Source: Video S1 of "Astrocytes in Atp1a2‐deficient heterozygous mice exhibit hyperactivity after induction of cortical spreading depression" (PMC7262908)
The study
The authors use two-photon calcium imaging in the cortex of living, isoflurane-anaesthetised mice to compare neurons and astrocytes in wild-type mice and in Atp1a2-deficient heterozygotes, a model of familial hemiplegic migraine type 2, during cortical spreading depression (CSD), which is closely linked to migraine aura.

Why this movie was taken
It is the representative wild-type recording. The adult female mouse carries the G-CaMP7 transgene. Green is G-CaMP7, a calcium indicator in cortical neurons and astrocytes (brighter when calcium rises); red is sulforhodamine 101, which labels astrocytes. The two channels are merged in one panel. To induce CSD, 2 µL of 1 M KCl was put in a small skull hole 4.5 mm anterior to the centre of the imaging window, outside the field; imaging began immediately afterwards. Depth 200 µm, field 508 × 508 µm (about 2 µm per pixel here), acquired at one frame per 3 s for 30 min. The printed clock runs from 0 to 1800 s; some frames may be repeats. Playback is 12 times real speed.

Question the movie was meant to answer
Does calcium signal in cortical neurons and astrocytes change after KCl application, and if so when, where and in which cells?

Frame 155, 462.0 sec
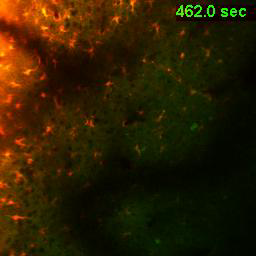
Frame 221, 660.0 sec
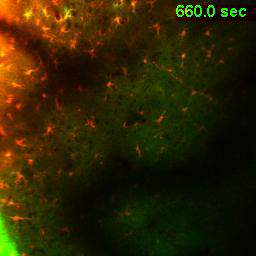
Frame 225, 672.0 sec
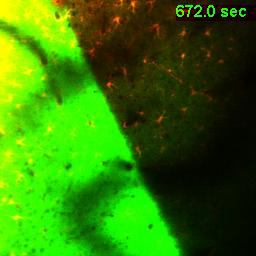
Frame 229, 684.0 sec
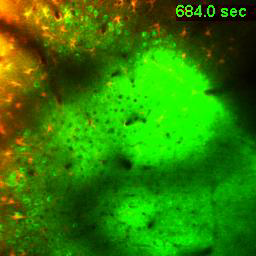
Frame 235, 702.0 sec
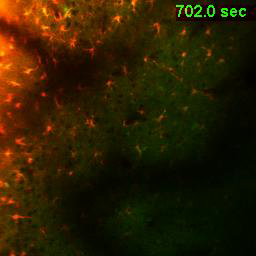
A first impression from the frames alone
The third depolarisation becomes a broken wave segment that stalls, shrinks and dies inside the field. Seen: the third G-CaMP7 front enters as a continuous edge (660-672 s), slows from about 24 to 12-16 µm/s, and by 684 s survives mainly as a bulge between vessel shadows. Its flank has nearly stopped, and tissue behind it is already at the ring-shaped-soma stage. The bulge does not advance further and is gone by 696-702 s. Calcium load shortens along the path (half-clearance about 19 s at entry, about 12 s late). Established: excitable-medium theory predicts that when the recovering back catches the front, a wave segment with free ends shrinks and dies, and partly refractory tissue can block waves. Inference: this may be a cell-resolution view of a depolarisation failing, which bears on why some auras stay confined.

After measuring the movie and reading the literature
Third depolarisation wave spares one corner
In the two mice filmed (one normal, one mutant), the first two waves of brain depolarisation lit the whole microscope field, but the third left one corner dark, with cell calcium signals fading and shortening toward the limit, while the rest of the wave carried on out of view.

What decides where a spreading depolarisation stops is unknown here, and the two available tests of incomplete recovery do not settle it. The time since wave 2 is nearly equal at the limit and elsewhere in both mice. Recovery of the post-wave dimming is slightly lower in the spared corner in the wild type but higher in the mutant. Potassium, DC potential and other depths were not recorded.

What is seen is firm. In 2 of 2 mice, waves 1 and 2 fill the field and wave 3 spares the upper-right corner. Of the SR101 spots there, 4 of 4 (wild type) and 5 of 5 (mutant) brighten in waves 1 and 2 and none in wave 3; just inside the limit, 2 of 5 and 4 of 6 still do. Peak signal in the corner is 1.26 times baseline in both third waves, against 6.7-8.4 before. Landmarks stay in place, so focus loss is unlikely.

The first reader overstated the event. The wave does not die in the field; its centre and lower part leave by the right edge. Only the upper end slows, to 11 um/s in the wild type and 1.2 in the mutant, while the core keeps 20-25. Shortening runs toward the flank: 18.9, 16.6, 13.6 and 7.3 s in successive 40-um bands. In wild-type waves 1 and 2 the shut-off follows the front; in wave 3 it sweeps in from the spared side.

The two mice differ. In the wild type, earlier waves show no gradient toward the corner. In the mutant they already shorten toward it, and their shut-off already turns. That points to a standing local difference exposed as waves weaken with repetition, at least in the mutant. A retracting open end remains possible, mainly in the wild type. Each successive wave is slower and shorter, but that this weakening causes the failure is inference.

The paper does not describe or plot the failure; its stills end before wave 3 and its speeds come from three easy positions (other figures). In kind it is known: later waves bypassing tissue crossed earlier are reported as seen and modelled, recurrent KCl waves are heterogeneous, and retracting ends were predicted. What remains new is a fine-scale view of the failing flank in two mice. Any link to confined migraine aura is untested.

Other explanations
1. Retracting open end in uniform weakly excitable tissue (about 20 %). For: wild type, flat w1 and w2, straight oblique limit, inward shut-off. Against: mutant pre-existing gradient; inward shut-off would also follow from a fixed limit; only one end seen. If the limit is a tip path, side-ways retraction is about 39 um/s (wild type) and 16 um/s (mutant), inferred from angles in a check.
2. Incomplete recovery decides the place (about 15 %). For: only third waves fail. Against: equal intervals, and recovery opposite in the two mice.
3. Continuation at another depth (about 15 % for part of it, overlapping). Not testable. Against: no signal beyond about 20 um and, in the wild type, no post-wave dimming.
4. Depolarisation without a G-CaMP7 rise (under 10 %). Against: wild-type corner does not dim. The mutant corner dims 9.2 % green with 9.7 % red, uninformative.
5. Focus, drift, shadow or clipping (under 3 %): a check.
6. Whole wave dying as its back catches its front: rejected, the rest leaves at full strength; near the end the shut-off does close in, but from the side.
Percentages are judgement; 1, 2 and the best explanation can be combined.

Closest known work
Nearest: PMC3882242 (passages opened): model in which the first wave crosses all and a later wave bypasses or slows in a slowly recovering area; it says experiments show this, citing James 1999, Smith 2006, Chen 2006 and 2007 (originals not opened). Same: a later wave spares tissue an earlier wave crossed. Differs: coarse model, cause set as slow recovery, which our two checks do not favour. Left as new: a fine-scale in vivo profile of signal height, duration and shut-off direction at the failing flank in 2 mice.
PMC2659426 (passages opened): theory of retracting wave segments, offered for migraine aura; no precise animal measurement. Same: receding open end and narrowing profile.
PMC7393358 (passages opened): mouse KCl waves propagate heterogeneously; blood-flow imaging, no cell-level view.
PMC7262908 (opened): the source, speed per wave only.

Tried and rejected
Vessel shadow as barrier: by eye the limit crosses bright tissue. Longer or shorter interval at the rim: no. Slower recovery in the corner: slight in the wild type, opposite in the mutant. Flat earlier waves in both mice: true only in the wild type; my first draft said so without this limit and is corrected. Local w1/w2 speeds inside the small corner (19.6-94 um/s) are too noisy at 6 s sampling to use. Mutant dimming as control: uninformative. Entry-to-exit shortening: absent. Eleven-word-type searches for a cell-resolved failing flank found none in open abstracts, which is weak evidence of absence.

